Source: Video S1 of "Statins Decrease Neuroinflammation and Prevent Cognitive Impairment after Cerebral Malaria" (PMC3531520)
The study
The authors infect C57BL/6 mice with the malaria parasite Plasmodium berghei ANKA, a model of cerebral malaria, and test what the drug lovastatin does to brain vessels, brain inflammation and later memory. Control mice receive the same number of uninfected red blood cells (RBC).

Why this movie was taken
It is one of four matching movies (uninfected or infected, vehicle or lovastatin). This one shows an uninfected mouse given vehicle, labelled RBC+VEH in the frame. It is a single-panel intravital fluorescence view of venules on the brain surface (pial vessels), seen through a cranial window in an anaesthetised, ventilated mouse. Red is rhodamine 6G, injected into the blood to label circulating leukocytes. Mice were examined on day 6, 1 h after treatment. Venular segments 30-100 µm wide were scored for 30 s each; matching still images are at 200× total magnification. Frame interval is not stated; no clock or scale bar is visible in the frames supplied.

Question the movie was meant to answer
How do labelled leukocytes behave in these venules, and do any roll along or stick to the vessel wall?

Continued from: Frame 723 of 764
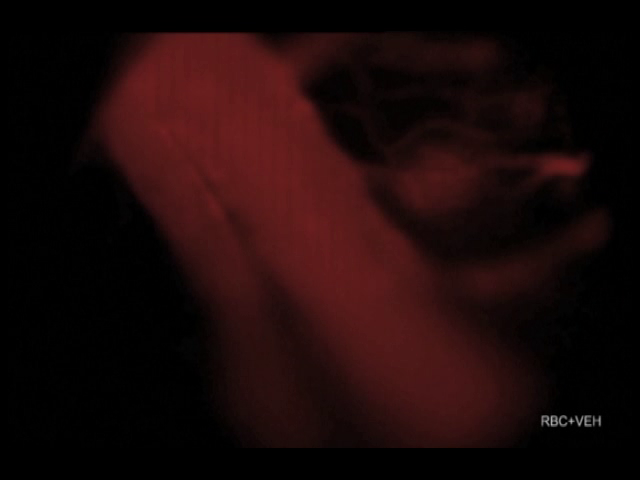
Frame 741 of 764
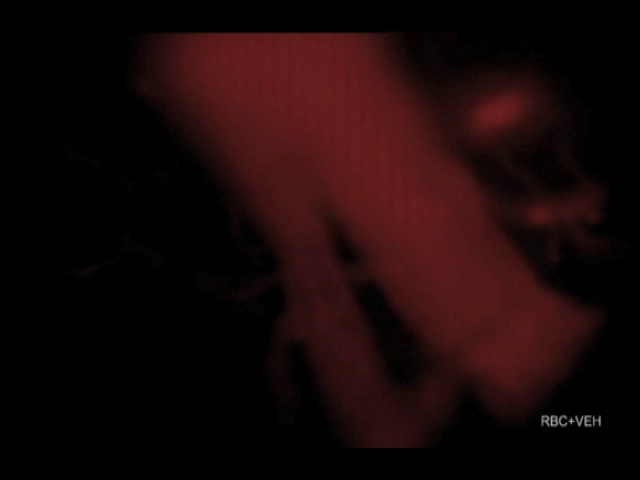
The venule shows no rolling, capture or release, but most of its attached cells can no longer be followed. The bed jumps about halfway through the interval, further than in earlier shifts, and stays blurred before refocusing. The cleft, the smaller limb and the oval glow all move together, so this is still the same vessel seen at a new position and depth, perhaps because the operator moved the field.

The shift shows more of the plumbing: a short vessel links the two limbs away from the trunk, a finer strand crosses the cleft, and small tributaries lie beside the smaller limb. Blood therefore probably has alternative routes between the limbs, as pial venules often do, though flow remains unreadable.

The oval glow tightens into an elongated body, favouring a vessel segment, perhaps turning into the cortex. A compact bright body lies among fine vessels near the side branch. The limb cell is out of view, but this body sits at almost the same distance and direction from the oval glow as the branch cell did in early views, so it is probably that cell, still attached.

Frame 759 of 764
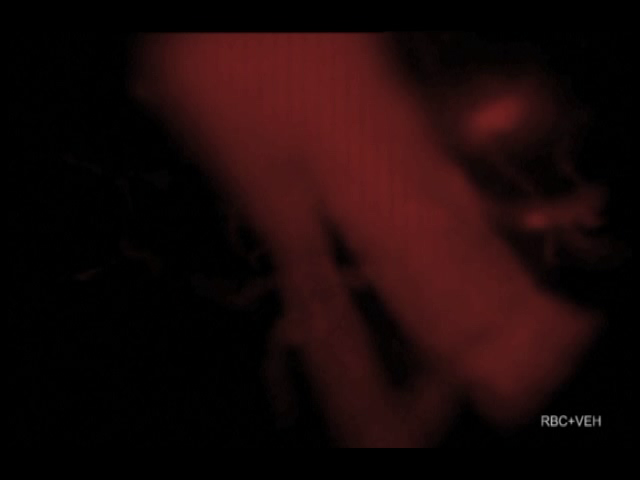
The venule shows no rolling, capture or release in this last stretch, but this depth could hide a faint event. The cells followed earlier along the cleft and in the larger limb still cannot be picked out in the lumen's even glow. Because they have faded with focus and returned many times, their absence here is not evidence that they detached.

The compact body among the fine vessels sharpens midway, then softens, and stays with those vessels as the tissue shifts slightly, so it is fixed rather than flowing. Its position relative to the oval glow still matches that of the branch cell in early views, which supports one cell held throughout. A dark gap appears to separate it from the large venule's wall, as expected if it sits within the side branch, though a stained wall cell would fit too.

Overall, the movie shows a few cells held in place, one cell that rolled in steps along the cleft and one that let go of the trunk wall. Such sparse and partly reversible contact suits a quiet, uninfected endothelium, although adhesion molecules, flow and elapsed time were never measured here.

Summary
In venules, activated endothelium can use selectins to make leukocytes roll, then ICAM-1 and VCAM-1 to let their integrins stop them. Resting brain endothelium displays little of this machinery; *P. berghei* ANKA raises brain ICAM-1 nearly tenfold (PMC3118350). This uninfected venule behaved accordingly: a few rhodamine-labelled cells held their places and most of the visible wall stayed bare.

Contact was not purely static. Between frames 105 and 273 one leukocyte travelled in steps along the cleft toward the trunk, about half the larger limb's width, while its neighbour stayed still. Between frames 655 and 657 the trunk-wall cell vanished while nearby cells and fine vessels stayed in view, so it probably let go. The limb cell kept its spacing from its neighbours through frames 65, 271 and 441, and the branch body at frame 759 sits where the branch cell was at the start.

The brain surface moved in depth repeatedly, probably with ventilation or pulse. The picture refreshes only about every eighth frame. At 25 frames per second, a guess, that is three views per second and about 30 s in all.

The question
The movie answers this largely. Several cells stay fixed (frames 1, 65, 271, 441), one rolls in stops and starts (frames 105-273) and one probably detaches (frame 657). Bodies seen in one view only (frames 255 and 431) are probably leukocytes or platelets passing. This is sparse interaction, like the low-level rolling seen in pial venules of sham-operated mice (PMC8818753).

Firm adhesion is the likeliest reading for the fixed cells, but stained cells of the wall would look alike, and the 30 s criterion cannot be verified. With so few distinct views, fast rolling or free flow would be missed or blurred into the lumen's glow. This single movie also cannot show what malaria or lovastatin changes.

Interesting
The rolling cell paused from about frame 123 to 197, jumped two cell widths in one step (frame 205), then closed on the cleft-head cell. Its stop-and-go pattern suggests bonds that form and break, and its direction suggests flow from limb to trunk. I am confident that it moved, less so of the mechanism or its fate after frame 281. Faster imaging with P-selectin or integrin blockade would test this.

The trunk-wall cell stayed for most of the movie, then left. In an uninflamed vessel that could be weak adhesion or a patrolling monocyte moving on. I am fairly sure it left the wall, but unsure where it went. Labelling CD45 and Ly6C, with depth-resolved imaging, would identify it.

A short vessel appears to bridge the limbs (frames 65 and 759), and the oval glow may be a vessel turning into the cortex. These could provide alternative drainage. The bridge is moderately convincing; the oval glow's identity is less so. Plasma-dextran angiography in depth, with flow measured before and after blocking one limb, would show their roles.

